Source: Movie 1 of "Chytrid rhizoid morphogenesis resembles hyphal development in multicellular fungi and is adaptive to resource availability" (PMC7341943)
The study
The authors film single living cells of the unicellular chytrid Rhizoclosmatium globosum (strain JEL800) by confocal microscopy, trace their rhizoids (anucleate, threadlike structures used for attachment and feeding) with neuron-tracing software, and measure their form under different conditions.

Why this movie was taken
It appears to be one of five replicate time series (Movies 1-5) describing normal development, with no inhibitor treatment; the file's own caption says only "Movie 1", and the growth medium is not stated in the main text. The methods label plasma membranes with the dye FM 1-43, which should be the grey signal here. A chytrid cell has a thallus (the cell body) and rhizoids. Single panel: a 3D view of a confocal z-stack in a white bounding box, with x, y and z axes at lower left. The clock runs from 01:00 to 11:00, read as hours:minutes, in 21 frames, so about 30 min apart. What time zero refers to is not stated. No scale bar.

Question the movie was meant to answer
How do the thallus and rhizoid system of a single cell change in size, shape and branching over 10 h, if at all?

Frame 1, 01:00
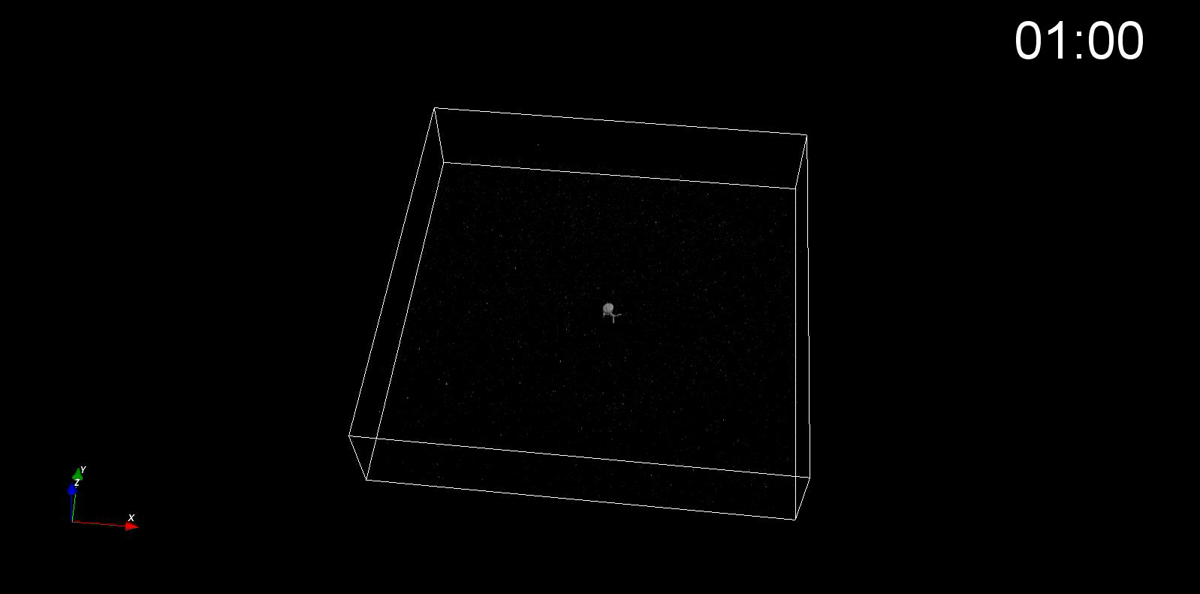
A single *Rhizoclosmatium* cell has already settled and polarised: its rounded thallus carries a short rhizoid that forks into two arms, each no longer than about one thallus diameter, and a smaller stub emerges nearby from the same side. The opposite side of the thallus is bare, so outgrowth is confined to one pole.

In chytrids generally, a swimming, wall-less zoospore settles, loses its flagellum, builds a wall and germinates. The thallus keeps the nucleus and later becomes the sporangium that releases new zoospores, while the anucleate rhizoids anchor the cell and take up nutrients. Everything a rhizoid needs to grow must therefore come from the thallus or be made locally from supplies sent out by it. Growth probably resembles that of hyphae in other fungi, with vesicles adding membrane and wall at the tips, supported by actin, but this movie cannot show that machinery. FM 1-43 should outline plasma membrane, so it reports cell shape rather than nuclei or wall.

The recording asks how one cell divides its growth between body and rhizoids, and whether the rhizoids mainly lengthen or keep branching. The existing fork shows that branching starts very early, though whether the stub is a second rhizoid or a branch near the base is unresolved.

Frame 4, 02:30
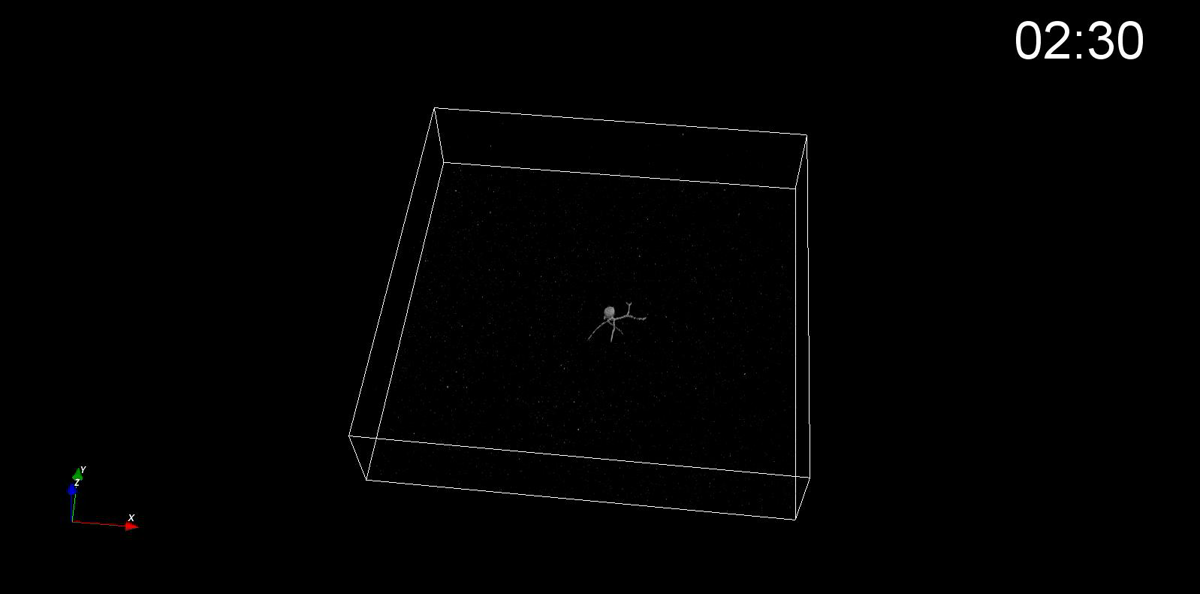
The cell is putting its growth into rhizoids rather than body: the thallus keeps its diameter while the arm on one flank lengthens from under one to about three thallus diameters and the other arm of the fork nearly triples. Branching keeps pace with extension. The flank arm has produced a side branch, first clear as a fork close to its tip, and the side branch now ends in a tiny fork of its own. New growing points therefore arise near tips, but half-hour sampling cannot separate tip splitting from a lateral bud just behind the apex.

The early stub has hardly grown and still shows as a small bump. The two thin processes beside it instead appear to come from a new branch at the root of the forked rhizoid, first seen under the thallus at 01:30. By 02:30 they point in different directions from before, and one has reached about three diameters, so young rhizoids probably swing before they are anchored.

Each new tip probably becomes another site of membrane and wall delivery, supplied from the thallus. Building attachment and absorptive surface first could later support thallus growth.

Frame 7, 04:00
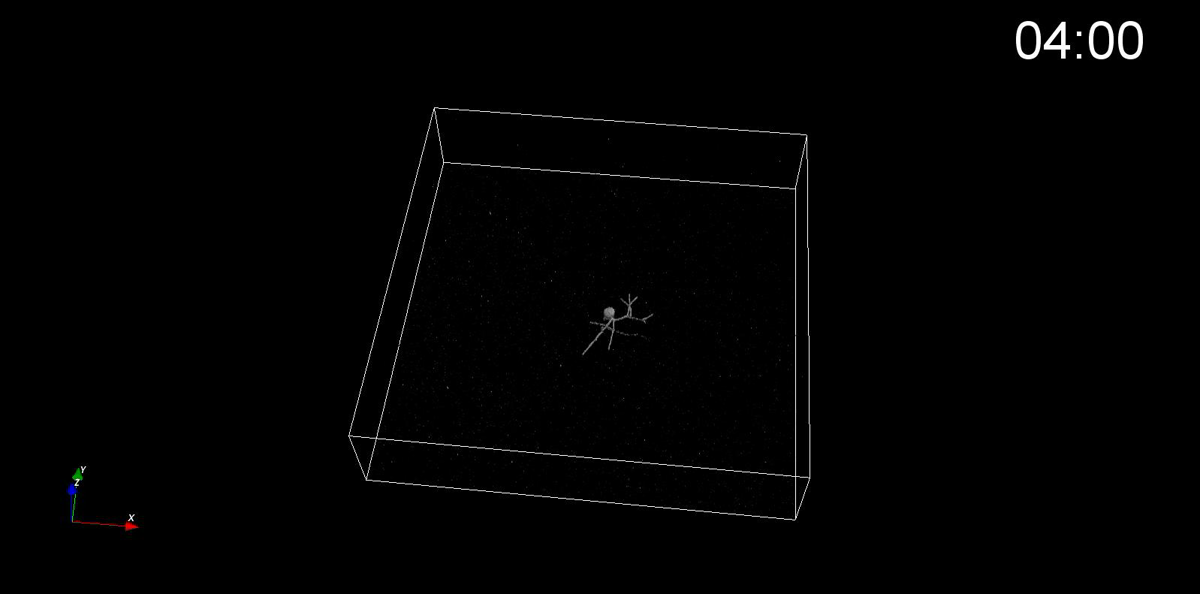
The cell is still investing mainly in its rhizoids, but its tips no longer advance together. The long arm on the flank opposite the forked arm extends by about one thallus diameter by 03:00, then stalls. Meanwhile, a faint process near the rhizoid base lengthens and another appears by 03:30 on the opposite side, so the thallus, still nearly unchanged in diameter, now feeds growth in several directions. Its supply may be shared unevenly among tips, or the stalled tip may have lost its local growth machinery; membrane dye cannot distinguish these.

The forked arm gains a shorter spur near its tip. A small process also appears beside the base of its side branch at 03:00 and seems to lengthen alongside it, so the third prong at 04:00 is probably this lateral branch passing behind or in front of the fork. That would favour budding behind the apex for at least some branches. The faint basal process changes angle between frames, supporting the idea that young rhizoids are not yet anchored.

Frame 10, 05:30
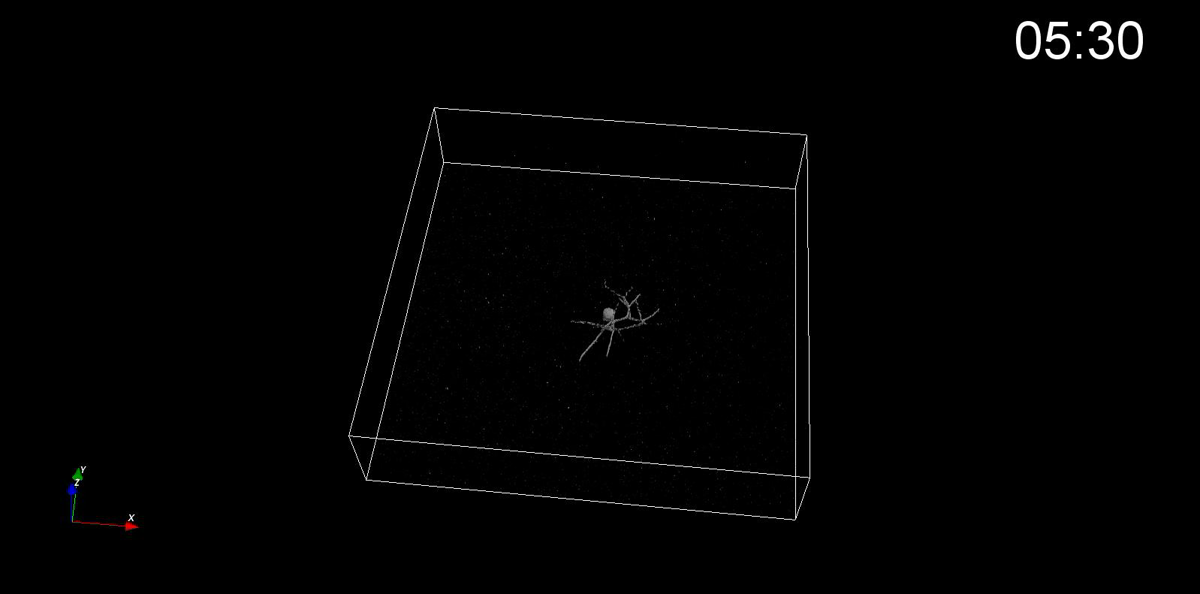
The cell keeps widening its rhizoid network while its thallus, flat in diameter until about 05:00, starts to widen, by less than a tenth. The younger processes now grow fastest. The faint one opposite the forked arm roughly doubles its length, whereas the two older, straight rhizoids each gain only about half a thallus diameter. The long one I called stalled is therefore still extending slowly. It also carries a tiny side spur from 04:30, about two diameters behind its tip, so a rhizoid can start a branch well behind its apex.

A thin process rises past the forked arm's distal fork by 05:00. It probably is not a new branch there but the end of the faint basal process, which has swung up behind the arm, since that process leads straight to it. The third prong of the side branch lines up with a neighbour at 04:30, separates again at 05:00 with a probable small fork, then points back over the thallus side at 05:30, which supports a separate, flexible branch.

Older rhizoids hold their angles while thin ones swing, so stiffening or attachment probably comes with age. The thin ones' dotted outline may reflect movement during the scan or weak signal.

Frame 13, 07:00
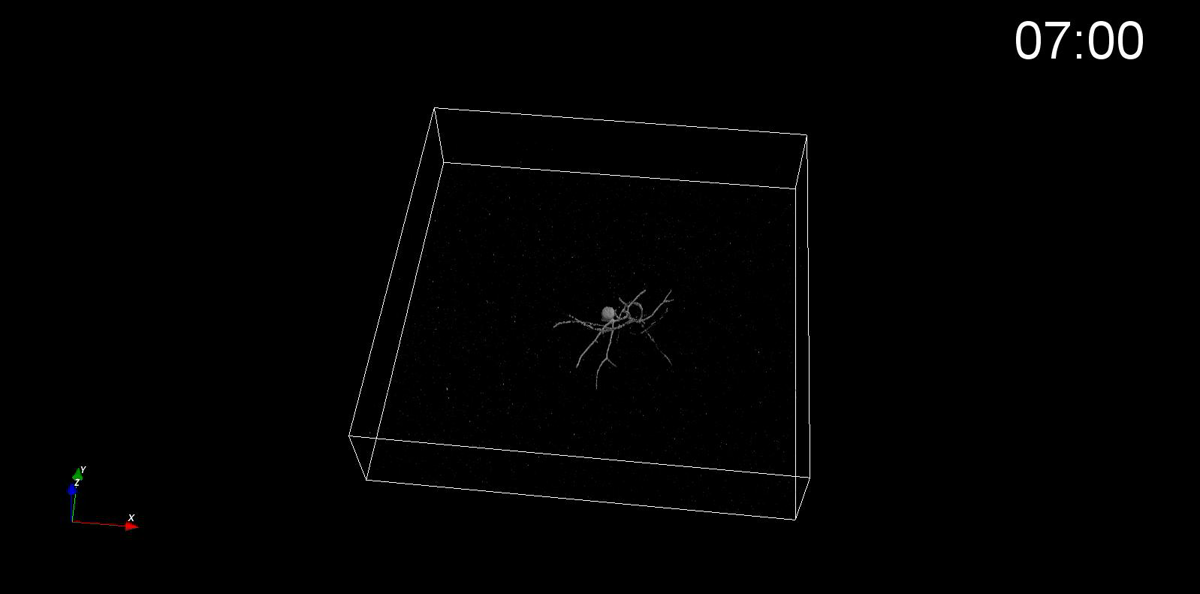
The cell is still putting most new surface into rhizoids, but its thallus is now clearly growing too, widening by roughly a sixth, and an older rhizoid has resumed rapid growth by branching. The shorter straight rhizoid shows two similarly short prongs at its tip by 06:00. One then reaches about two and a half thallus diameters by 07:00 while the other stays just under one, and its longer straight neighbour gains only about half a diameter. The near-equal start fits tip splitting, although an early bud behind the apex remains possible. Supplies were then probably routed mainly to one tip. On the longer rhizoid the side spur lengthens slowly, so lateral buds can stay small for hours.

The forked arm also extends and ends in a small new fork by 07:00. Opposite it, the formerly dotted process lengthens and becomes more continuous, beside a second process, consistent with steadier or better-attached rhizoids.

The side branch's processes arch toward the thallus at 06:00. The larger loop at 07:00 is probably the thin basal process, which rises past the side branch at 06:00 and curls over it an hour later; overlap in this view could complete the ring, and fusion is not established. Faint processes on that flank still change angle.

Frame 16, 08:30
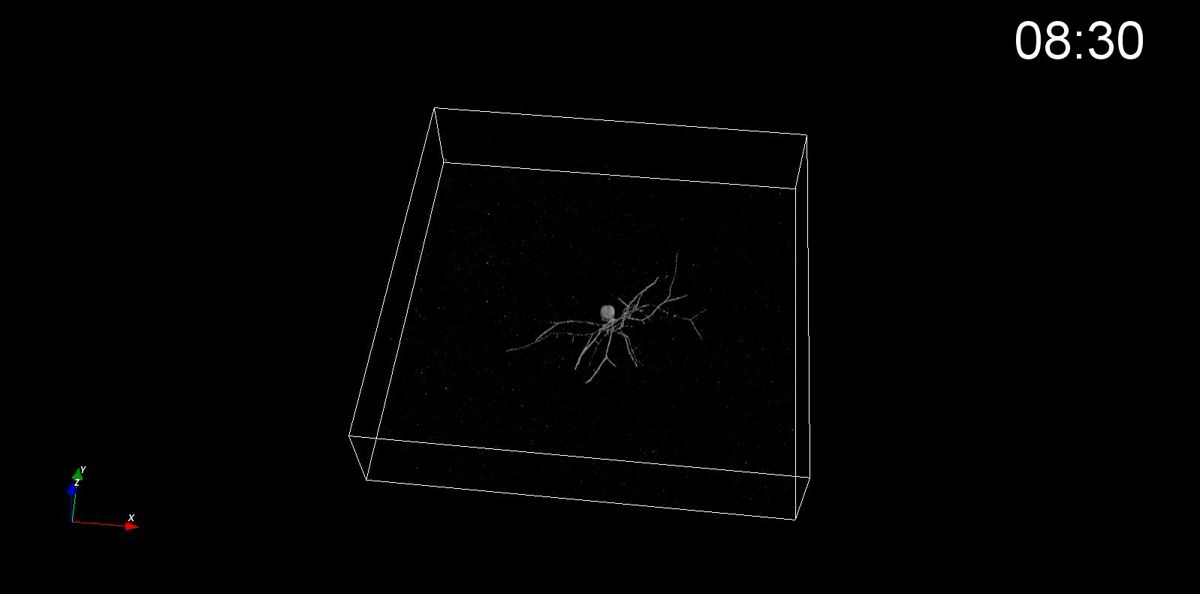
The cell now sends most new growth into the two flanks of its rhizoid system, while the two older straight rhizoids gain almost no length and the thallus widens by about a tenth. The forked arm repeats the earlier uneven fork: by 08:30 one prong reaches over three thallus diameters, its partner less than two. Such unequal daughters fit competition for thallus-supplied material, though branch age or local conditions could also bias growth.

On the opposite flank, reach increases by roughly three diameters, mainly after 08:00. Two processes meet or cross there, so I cannot tell which carries the farthest tip; one of them was still pointing another way at 07:30, so straightening probably adds to the gain. One forks near its end from 07:30. The other bears short side spurs far behind any tip by 08:30, which favours lateral budding along an existing rhizoid. Additional thin processes near the base, some side by side, crowd the space between older rhizoids; some may have swung in rather than newly formed.

The loop opens after 07:00 and is gone by 08:30, so stable fusion is unlikely. The faint process beyond the forked arm swings and later shows a distal fork, suggesting that a rhizoid can branch before it is firmly anchored.

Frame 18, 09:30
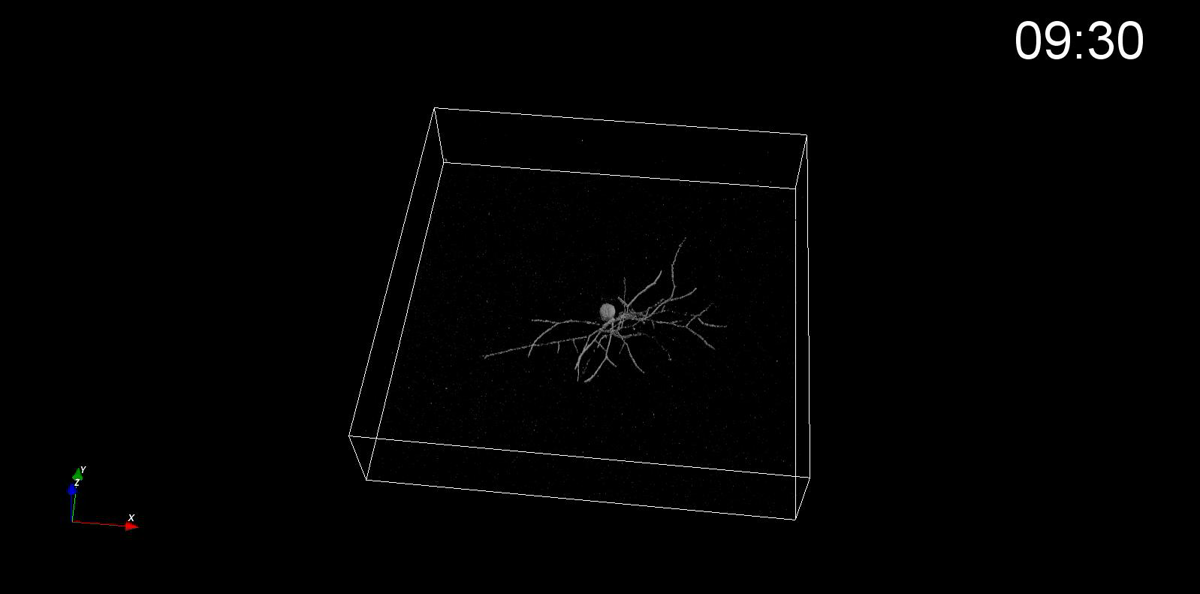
The cell is extending young growing points on both flanks, while its thallus enlarges slightly. The two crossed processes separate by 09:00: the straighter one carries the farthest tip, and its side spurs, well behind that tip, roughly double in length. Sustained growth of these spurs favours lateral budding, so branching need not be confined to tips. New sites of wall and membrane delivery probably form along an existing rhizoid, filling in territory it has already crossed.

On the other flank, the fork beyond the forked arm barely moves while both prongs lengthen to more than two thallus diameters, so that rhizoid is probably better supported and, unlike earlier forks, shares growth nearly evenly. A strand beside one prong looks like a further branch at 09:30, but a dotted line leads from it back toward the base, so it is more likely a separate rhizoid crossing there. The forked arm's long prong bends toward the thallus and back, so distal parts stay flexible.

The longer of the older straight rhizoids still does not advance. The prong that seems to leave its tip by 09:30 is probably a side branch of the far-reaching process, which runs alongside it and has now grown past its end.

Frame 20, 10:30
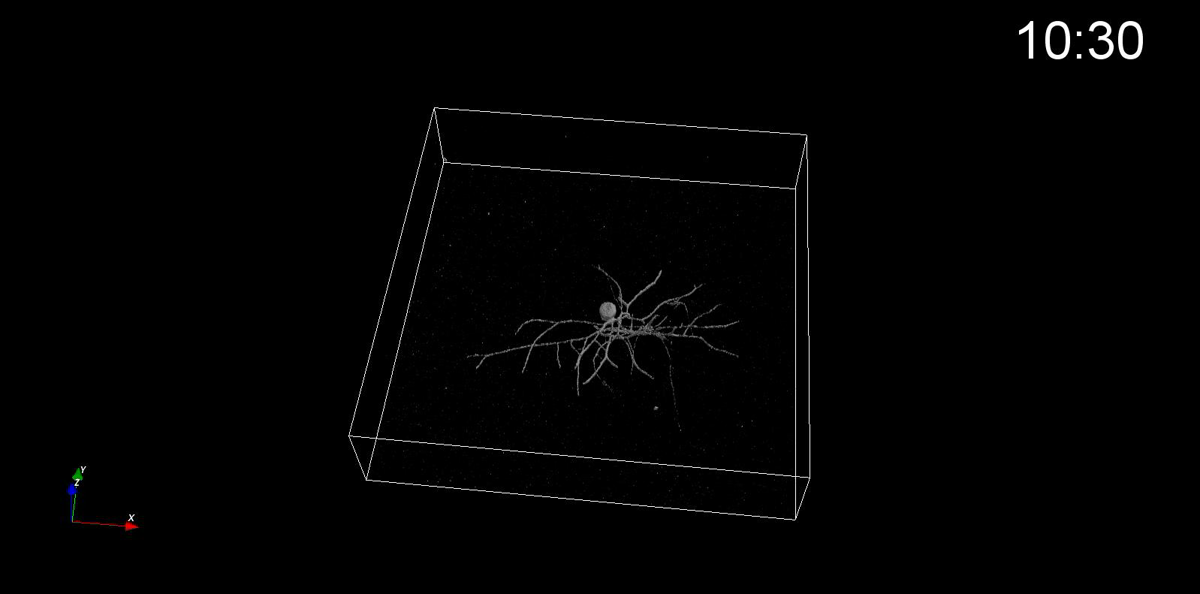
The cell is still spending mainly on its rhizoids: tips on both flanks advance by about one thallus diameter while the thallus widens by less than a tenth. The far-reaching process opposite the forked arm repeats the pattern of advance and fork, with a tiny fork at 10:00 and a prong about one diameter long by 10:30. Its main side spur also about doubles, so established rhizoids can extend at the apex and behind it together, probably because supplies reach both. The longer old straight rhizoid, by contrast, keeps its tip in place while the strand beside it grows about one diameter farther on, so arrest can be local to one tip.

The forked arm's long prong leaves its outward position by 10:00, when the arm's end looks doubled, and a hooked strand remains there at 10:30. It more likely folded back than was lost, though partial retraction is possible.

A faint process from the crowded base now reaches about six diameters, after appearing short and curved. That jump is probably partly swinging or straightening, so it should not be read as pure growth.

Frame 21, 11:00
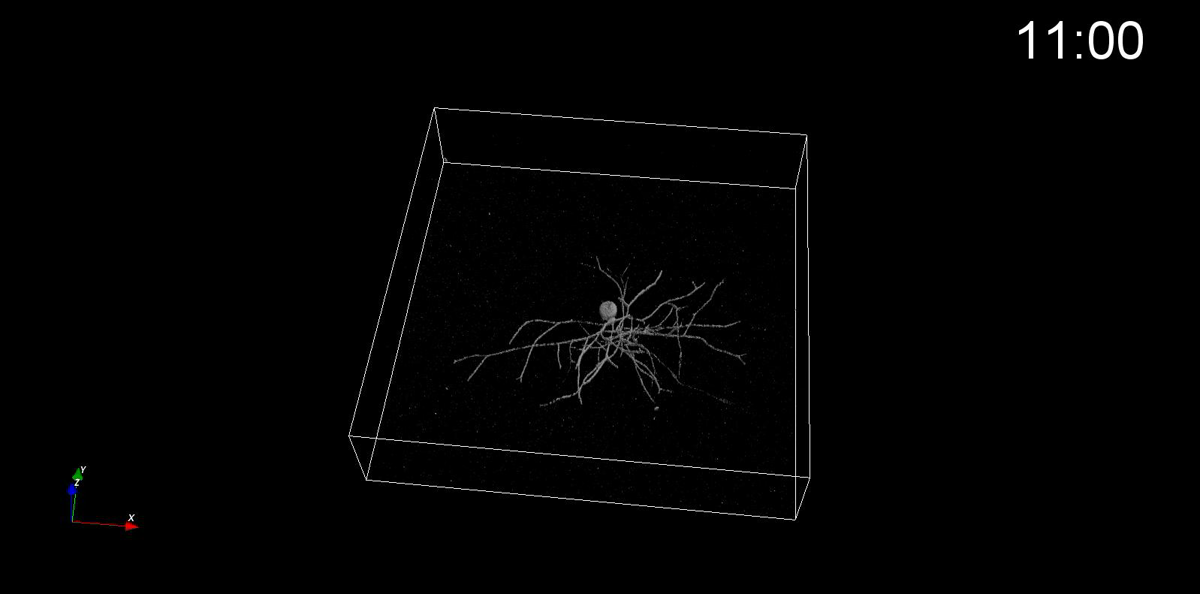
The cell ends the recording still extending and branching, and its thallus is still widening by about a twentieth over this last half hour. The far-reaching process opposite the forked arm advances by about one thallus diameter while its prong roughly doubles, so both daughters of that fork are growing together. Several other tips, including a neighbour and the forked arm, now carry small prongs, while some rhizoids barely lengthen. Growth is therefore still allotted tip by tip, probably through uneven supply from the thallus or differences in local growth machinery.

The faint six-diameter process appears to have swung toward the forked-arm flank with little change in length, supporting my caution about its earlier jump. Another strand now lies along the shorter straight rhizoid and reaches about three diameters past its tip, too far for half an hour's growth at the rates seen, so it probably swung in as well. A long strand hangs from the former hook, consistent with the prong having folded back.

Over ten hours, the cell turned a short fork into a network about eighteen thallus diameters wide, while the thallus itself became about 1.7 times wider. No zoospore release is visible.

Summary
A single chytrid cell builds an attachment and feeding network from one pole, first with no change in body size and then alongside a steadily growing body. At 01:00 the rounded thallus bears a short forked rhizoid and a nearby stub. By 04:00 several rhizoids radiate from that pole, one with a branched side arm, while the thallus has not widened. Thallus growth becomes measurable after about 05:00. By 07:00 an older straight rhizoid has forked unequally, and both flanks have extended. Spread then accelerates: by 08:30 a far-reaching process carries side spurs behind its tip, and by 11:00 the network spans about eighteen thallus diameters. The thallus ends roughly 1.7-fold wider, or about fivefold larger in volume if spherical, so its growth was late but substantial.

Rhizoids lack nuclei, so the thallus must supply them directly or support local synthesis. In chytrids, actin and wall synthesis shape rhizoids much as they shape hyphae, and blocking normal actin assembly causes excess branching [PMC10512372]. Vesicles therefore probably deliver membrane and wall to many tips here too, but the membrane dye shows only the resulting shape. No zoospore release is visible.

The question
The movie answers the question clearly in qualitative terms and partly in numbers. The thallus stays rounded, keeps its width for about four hours, then enlarges until the end (compare 01:00, 05:00 and 11:00). The rhizoid system lengthens and branches throughout, its span rising about sixteenfold in this view. Its traced length, flattened into the same view, rises from about two initial thallus diameters to at least 150. Growth is uneven among tips. Overlap, faint processes and swinging strands make these rough figures and prevent reliable tip counts or branching rates; those need 3D tracing. There is no scale bar, so sizes are relative. Two replicate movies also show spreading, branching rhizoids and a thallus that roughly doubles in width, though the flat early phase is clearest in this cell.

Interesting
Branches may arise in two ways. Near-equal prongs at a tip (06:00) suggest splitting, while spurs well behind an apex, on an old straight rhizoid from 04:30 and on the far-reaching process from 08:30, suggest lateral budding. I am fairly confident of the spurs and less so of splitting. Imaging every minute or two with markers for actin or new wall would show where each branch starts.

Sister tips often grow unequally (07:00, 08:30), yet some share growth evenly (09:30, 11:00), and the longer old straight rhizoid's tip stops from about 08:00 while its neighbours advance. This could reflect competition for supply from the thallus or local differences; the pattern is clear, the cause a guess. Ablating one sister with a laser and measuring the other would test competition.

Thin rhizoids swing, and a loop seen at 07:00, probably a curled thin process, is gone by 08:30, while older straight ones mostly hold their angles. Anchoring or wall stiffening may vary along the network. I am confident of the movement, though not of its cause; drift in the medium could contribute. Gentle flow, adhesive versus non-adhesive surfaces and wall staining would separate these.

